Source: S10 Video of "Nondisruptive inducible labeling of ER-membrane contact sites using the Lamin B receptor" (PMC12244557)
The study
The authors use rapamycin, which makes FKBP and FRB tags bind each other, to link an ER protein to an anchor protein on another organelle in living human cells, and ask whether this can be used to mark places where the two membranes lie close together.

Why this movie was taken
It applies the approach to the ER and Golgi in a live mitotic HCT116 cell. Left panel: LBR-FKBP-GFP (Lamin B receptor, an ER and inner nuclear envelope protein; green in merge). Middle: FRB-mCherry-Giantin(3131-3259), the Golgi anchor (magenta in merge). Right: merge, with DNA stained by SiR-DNA (blue). Rapamycin (200 nM) is added between the first and second frames. Spinning disc confocal; 10 frames, printed clock (mm:ss) 00:00 to 05:00. The two boxed regions are shown as insets at 3x. Scale bar 10 µm.

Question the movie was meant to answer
Does the distribution of the LBR or Golgi anchor signal change after rapamycin in a mitotic cell, and if so, where and when?

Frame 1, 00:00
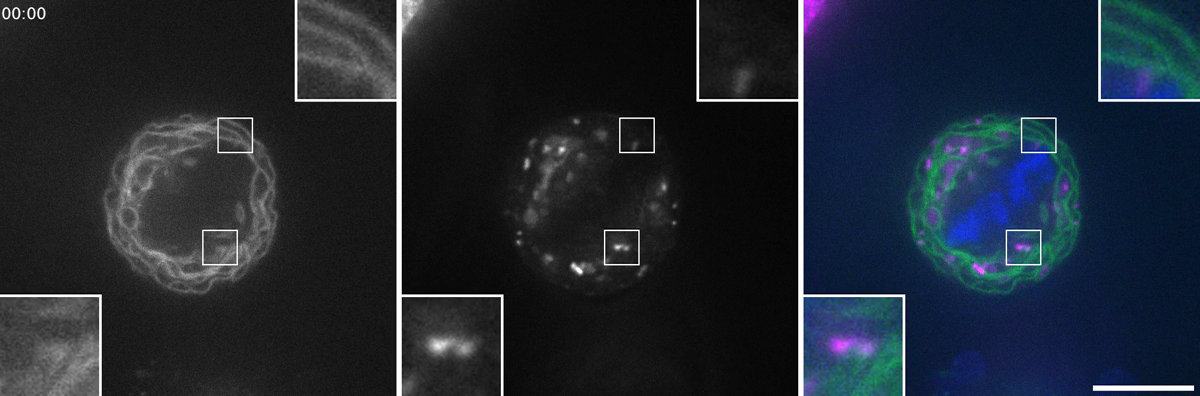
This HCT116 cell is in mitosis, probably at or near metaphase: its chromosomes form a compact band across the cell centre, and no nuclear rim surrounds them. With the envelope dismantled, LBR, which in interphase is held mainly at the inner nuclear membrane, now resides in the mitotic ER. That ER appears as nested, curved membrane profiles around the periphery, largely excluded from the chromosome and spindle region. The Golgi ribbon has broken up, as is known for mitotic mammalian cells, so the Giantin anchor marks scattered puncta and larger blobs, many lying between or beside ER layers. One rounded Golgi-anchor structure on the cell's flank sits within a loop of ER.

Before rapamycin, FKBP and FRB have no reason to bind, and LBR runs fairly evenly along the ER. In the lower boxed region, a bright pair of Golgi fragments has no matching LBR concentration; in the upper one, continuous ER layers pass near a faint Golgi spot.

Rapamycin should crosslink the two proteins only where the membranes are close enough for the tags to meet across the cytosolic gap. LBR diffusing through the ER could then be trapped there as local patches. Forced tethering could also create or enlarge appositions, so timing and extent matter.

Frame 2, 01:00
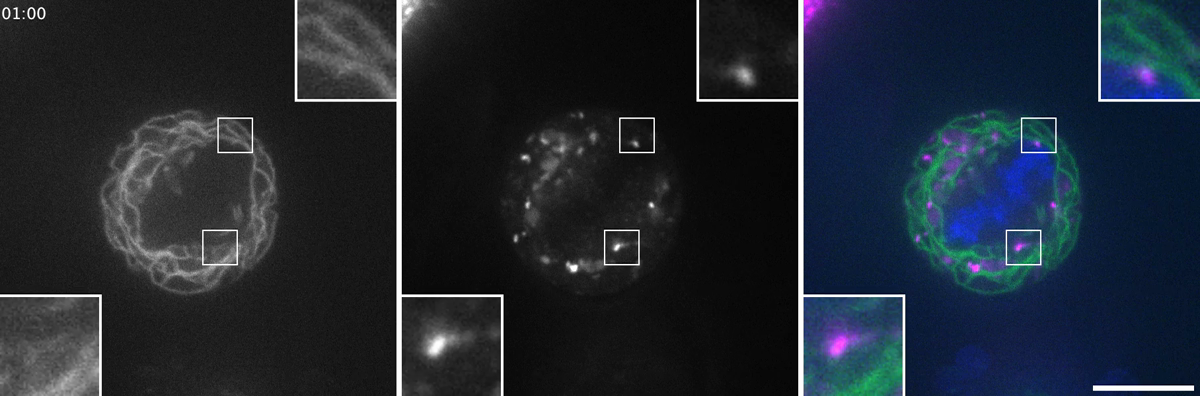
This is probably the first frame after rapamycin, and LBR has not yet redistributed visibly. It still runs as continuous ER layers, with no local patch matching the Golgi fragment in either boxed region. Rapamycin enters cells quickly, but it must first join FKBP to FRB, and enough LBR must then diffuse through the ER and be trapped for a patch to stand out. Any early binding is probably still too sparse to see.

The membranes themselves have moved. The ER layers have shifted and refolded, and the Golgi fragments have changed position. The lower pair now appears as one bright spot with a faint tail, and a compact, brighter spot lies between the inner ER and the chromosome edge in the upper box. Without matching LBR enrichment, this is better explained by drift of mobile mitotic Golgi fragments, or their passage through the focal plane, than by anchor recruitment. The chromosomes remain in one central band, so anaphase has not visibly begun.

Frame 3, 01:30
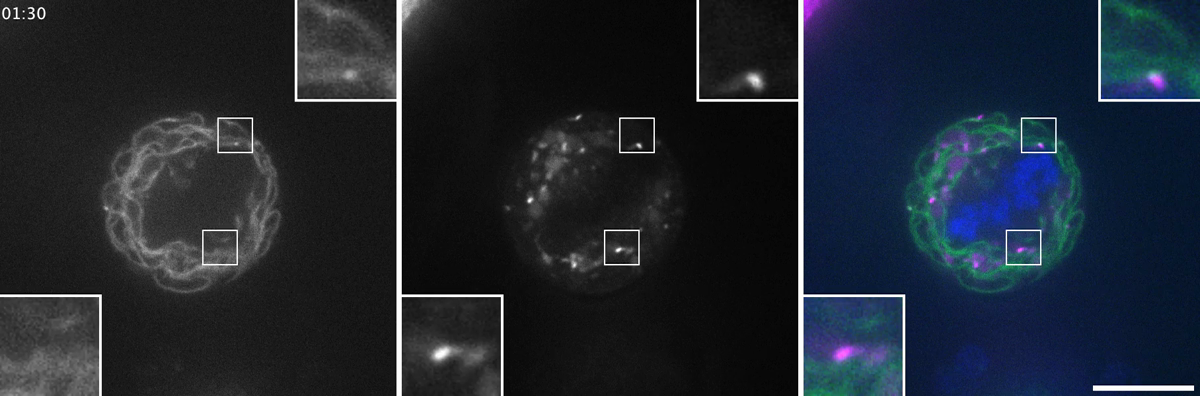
The first local LBR patches are now appearing, which fits rapamycin beginning to trap LBR where ER and Golgi membranes lie close together. In the upper box, a small LBR spot stands out from the ER and partly overlaps the Golgi fragment, which had no LBR match 30 s earlier. A second LBR spot has appeared on the outermost ER at the cell's flank, coinciding with a small anchor-positive punctum. On the outermost ER above that flank, LBR has also thickened into a short streak along the thin tail of a bright Golgi fragment, while the bright end of the fragment stays nearly free of it. LBR probably diffuses along the ER until its FKBP is captured by FRB on the Golgi. The slight offset in the upper box could mean that only one side of the fragment faces ER, or that it moved between channel exposures.

Capture is selective so far: the bright lower-box fragment and the large, dim Golgi blobs lack LBR foci, and most LBR still runs evenly along the ER. Either those membranes are too far apart, or too little LBR has accumulated to see. The chromosomes still form one band, so mitotic exit does not explain these patches.

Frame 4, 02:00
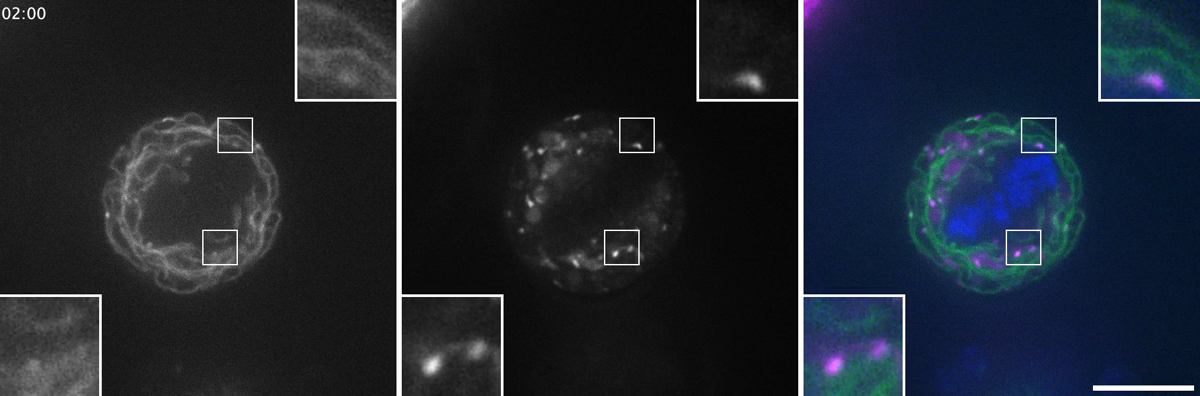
LBR capture is still patchy, but the first foci have lasted for 30 s. The LBR spot on the outermost ER at the cell's flank persists and still coincides with a weak anchor punctum, as expected if LBR is being held there by FKBP-FRB binding. The LBR streak beside the Golgi fragment on the outermost ER above that flank also persists. On each side of the upper box, just outside it, a small LBR focus now coincides with a Golgi punctum, and along the inner ER of the flank a few small Golgi fragments show slight LBR overlap.

In the upper box, the LBR spot has dimmed but not gone: a faint, broader LBR patch still lies over the bright Golgi fragment and remains above the neighbouring ER. The fragment may have turned, or its contact may have shifted partly out of the focal plane. In the lower box, the Golgi signal now resolves into two fragments, the brighter one with at most a faint LBR spot.

Most LBR remains evenly spread and the large dim Golgi blobs lack enrichment, so tethering is probably still limited to small, close appositions. The chromosomes have not separated.

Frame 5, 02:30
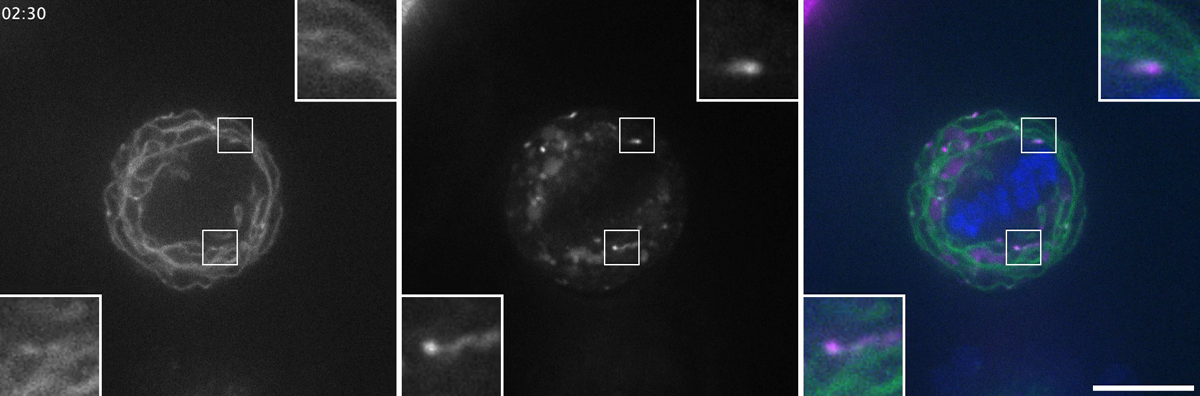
LBR capture now seems to reach both boxed Golgi fragments, though weakly. In the upper box, the fragment has lengthened alongside an ER layer, and the faint LBR patch of 30 s ago has become a streak lying over it, so the contact has changed shape with the fragment rather than been lost. In the lower box, the two Golgi fragments now look like one bright spot with a thin tail. They may be joined by a tubule, or a tubular element may have rotated into the focal plane. LBR is only slightly raised at the spot and along parts of the tail, close to the noise. Of the two foci beside the upper box, the one toward the Golgi-rich flank has brightened over an elongated Golgi fragment, while the other is no longer visible.

On the flank, a small focus positive for both markers sits where inner ER meets the end of a large dim Golgi blob, while the body of that blob stays unenriched. The outermost ER focus there persists, but dimmer and with less anchor signal, so part of that contact may have left the optical section. Most LBR is still spread along the ER, and the chromosomes remain in one band.

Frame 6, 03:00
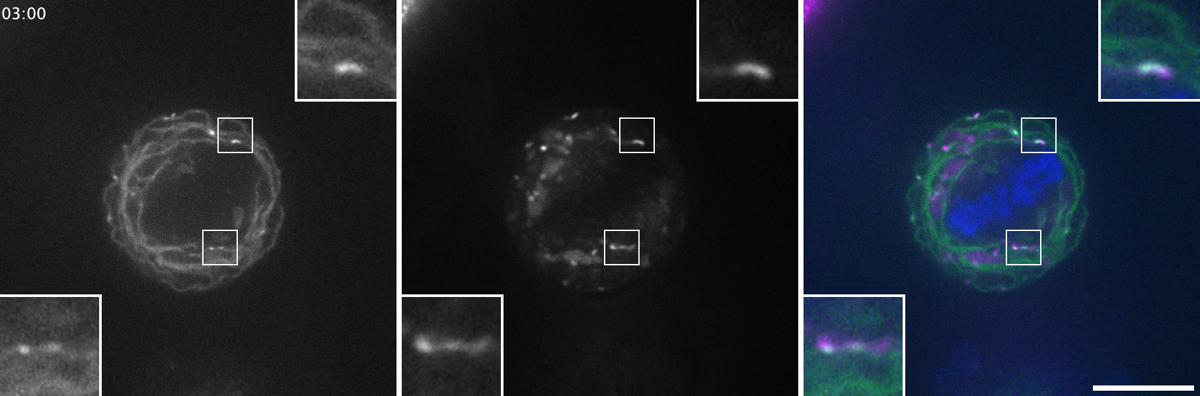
LBR trapping is now unmistakable at both boxed Golgi fragments. In the upper box, the faint streak of 30 s ago has become the brightest stretch of ER nearby, a short curved patch following much of the Golgi fragment. Neighbouring ER layers have not brightened alongside it, so better focus alone is a poor explanation. One end of the fragment remains anchor-rich with less LBR, suggesting that only part of its surface is bound, or that it moved slightly between exposures.

In the lower box, LBR collects as separate foci along the now beaded Golgi element rather than coating it evenly. Discrete close appositions would produce this, although uneven anchor density could contribute. The focus just outside the upper box, on the side toward the Golgi-rich flank, has also strengthened, and a new one positive for both markers has appeared on the outermost ER of that flank.

The large dim Golgi blobs still lack matching enrichment, and most LBR stays along the ER. Tethering may be extending these contacts as well as marking them; the frames cannot separate the two. The chromosomes remain in one band, so this accumulation precedes any visible anaphase.

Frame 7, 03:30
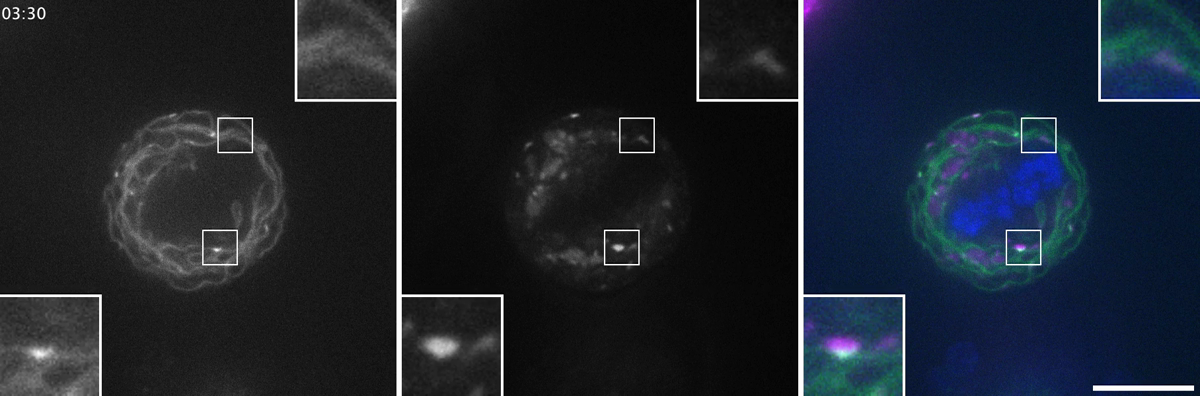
LBR stays captured on the lower boxed Golgi element as that element changes shape. The beaded profile has become one bright anchor spot with a dimmer piece beside it, and the separate LBR foci are replaced by a single stronger one. Either the Golgi element contracted and gathered its contacts together, or it rotated so that they overlap in this optical section. LBR is concentrated along one side of the spot, consistent with ER touching only that face.

In the upper box, the striking LBR patch has gone, and the Golgi anchor there has faded sharply too, leaving a dim remnant beside smooth ER. Joint loss suggests that the fragment and its attached ER left the focal plane together, rather than FKBP-FRB bonds releasing, which is unlikely while rapamycin remains.

The LBR focus just outside that box persists, as does a small one deep in the opposite flank's ER layers. The large dim Golgi blobs remain unenriched, and the chromosomes have not separated.

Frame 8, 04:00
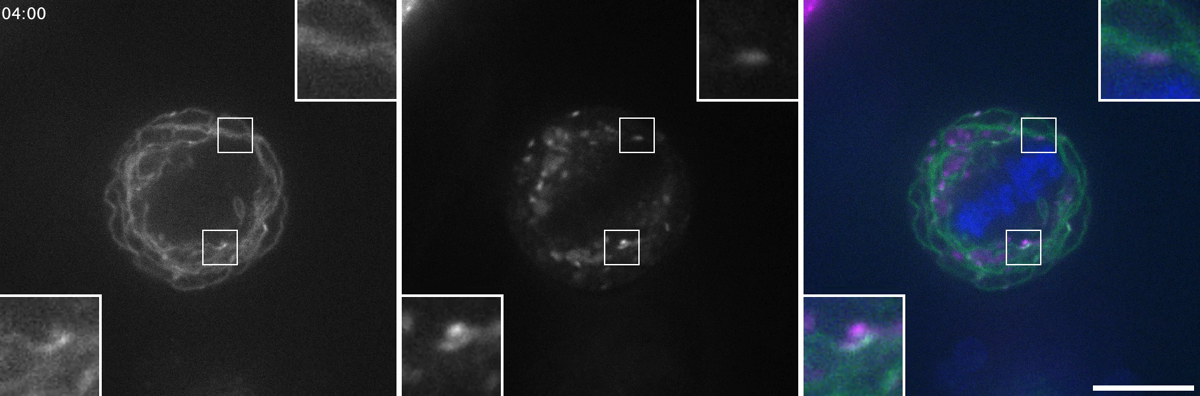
LBR remains captured on one face of the lower boxed Golgi element, and the contact now looks like an extended strip. The single focus of 30 s ago has become a short, curved LBR streak along the side facing the peripheral ER, while the brightest anchor spot sits about 0.4 µm inside it, toward the chromosomes. LBR on only one side in two successive frames supports binding being limited to the face that ER reaches; a fixed shift between channels is unlikely, because the two markers nearly coincide at the fragment on the outermost ER. The change in shape could mean that the contact spread, or that the element turned to show it edge-on.

In the upper box, the Golgi fragment is still dim, at about half its brightness of 03:00, and lies beside an ER layer without a distinct LBR patch. This fits the fragment and its contact having moved largely out of the focal plane. The focus just outside that box is no longer clear either, but the fragment on the outermost ER keeps its LBR, which now overlaps its body.

Large dim Golgi blobs remain unenriched, and the chromosomes have not separated.

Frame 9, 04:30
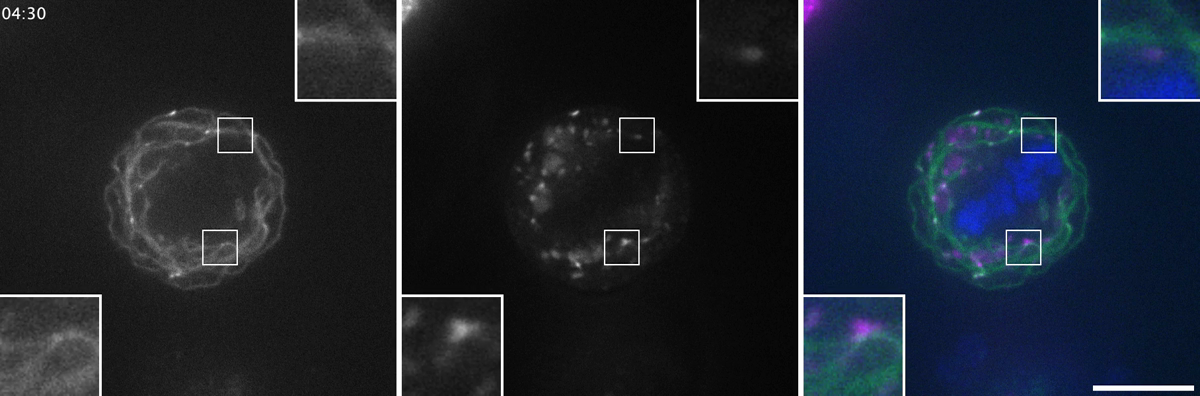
LBR capture now shows most clearly outside the boxed regions, at small foci on peripheral ER. The Golgi fragment on the outer ER above the flank rich in Golgi fragments, which has carried LBR beside it since 01:30, has become a compact spot strong for both LBR and the anchor. LBR there rose by about half in 30 s while neighbouring ER did not brighten, so more LBR has probably been trapped at a contact that stayed in view. A close pair of foci sits on peripheral ER near the opposite end of that flank, over a short Golgi fragment. Just outside the upper box, an LBR focus where ER strands meet coincides with a small anchor punctum. Along the flank's inner ER, three more small foci carry both markers, two of them bordering a large dim Golgi blob.

In the lower box, the strong LBR streak has gone although the Golgi spot remains bright; only a thin ER layer with slightly raised LBR follows its ER-facing edge. That side has probably turned or shifted largely out of the optical section, since FKBP-FRB is unlikely to release while rapamycin remains. The upper fragment is dimmer and still lacks a patch. Large Golgi blobs remain unenriched, and the chromosomes have not separated.

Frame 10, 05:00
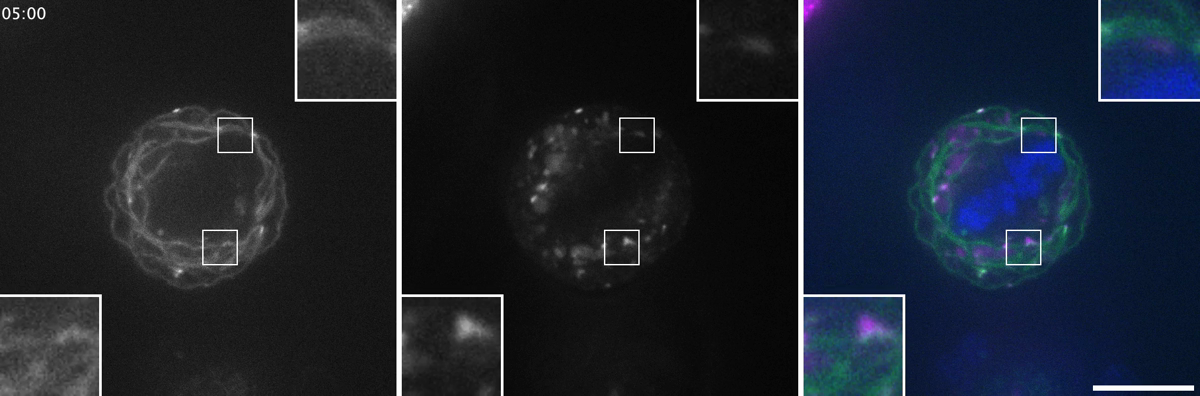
LBR remains trapped at scattered small ER-Golgi contacts five minutes into the recording, without moving wholesale to the Golgi. Two compact foci positive for both markers still border a large dim Golgi blob on the flank, while its body stays unenriched. Their neighbour farther along the inner ER is no longer visible. The strong outer-ER focus persists with LBR and anchor coincident, and the pair near the opposite end of the flank has drawn together into one brighter LBR focus, still over a short Golgi fragment. A focus also persists in the ER of the opposite flank, where it has been seen since 02:00.

In the lower box, weak LBR still follows the ER-facing edge of the bright Golgi spot. In the upper box, smooth ER arches past a dim fragment without a patch.

LBR thus changed locally from about 01:30, before any visible anaphase, while Golgi fragments mainly moved. The outer-ER contact has been present in every frame since then, so capture can last at least three and a half minutes when a fragment stays in view. Loss of other foci probably reflects membrane motion through the optical section; whether rapamycin marked existing contacts or enlarged them remains open.

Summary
In this mitotic HCT116 cell, LBR lies in nested ER layers around the spindle region, and the Giantin anchor marks dispersed Golgi fragments. Rapamycin can join their tags only where the two membranes come close, so LBR diffusing through the ER should be trapped there. At 00:00 LBR ran fairly evenly along the ER, and at 01:00 it still did; in both frames it was no higher at Golgi puncta than at randomly placed sites. The first foci appeared at 01:30, at the upper boxed fragment and at two sites on the outermost ER. At 03:00 LBR formed a patch along much of the upper fragment and separate foci along the beaded lower Golgi element. The upper patch was gone by 03:30, when most of that fragment's anchor signal had gone too. The lower element carried LBR along its ER-facing side at 03:30 and 04:00, and only weakly from 04:30. Many foci came and went, probably as membranes moved through the optical section, but a fragment on the outermost ER kept LBR beside or over it from 01:30 to 05:00 and brightened sharply at 04:30. Most LBR stayed along the ER, and the chromosomes stayed in one band throughout.

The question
Partly answered. LBR does redistribute after rapamycin: it gathers locally at small Golgi fragments, faintly from 01:30, most clearly at 03:00 in the upper box, at 03:30 in the lower box, and at 04:30 and 05:00 on the outermost ER. About a third of detectable Golgi puncta had strong LBR within 0.4 µm at 03:00 and 03:30, and none at 00:00 or 01:00. The Golgi anchor moves and changes shape, but it was already punctate and shows no clear rapamycin-linked redistribution. One contact lasted at least three and a half minutes; the lifetimes of the others are unknown, because one optical section every 30 s loses moving fragments. The movie also cannot tell whether rapamycin marked existing contacts or enlarged them. Enlargement is plausible, since tethering another ER protein to the plasma membrane in HCT116 cells relocated the ER itself (PMC9066052). With one cell and no untreated or non-binding Golgi control, the link to rapamycin rests on timing and overlap.

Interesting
1. The large dim Golgi blobs stay without LBR across their bodies, even when small foci border them (05:00). Blobs and a fine haze of Golgi vesicles are known in mitotic cells (PMC4679863). These may be clusters of vesicles out of ER reach, carry too little anchor, or be out-of-focus signal. Confidence is moderate for the pattern and low for the cause. Correlative electron microscopy and measuring LBR against anchor intensity in fast z-stacks would help.

2. LBR covers only part of some fragments: discrete foci at 03:00, one side at 03:30 and 04:00, and at first only the tail of the outermost fragment. Contacts may be limited to certain Golgi faces. Confidence is moderate: a fixed channel shift is unlikely because other foci coincide, but motion between channel exposures could offset the signals. Simultaneous two-colour, super-resolution imaging with cis and trans Golgi markers would test it.

3. The lower Golgi element changes from paired spots to a thin line at 02:30 and 03:00 and back to a compact spot. It may be a tubule that stretches and contracts, perhaps pulled by tethered ER, or it may simply rotate. Confidence is low. Fast volumetric imaging with and without rapamycin, and with microtubules depolymerised, could separate these.

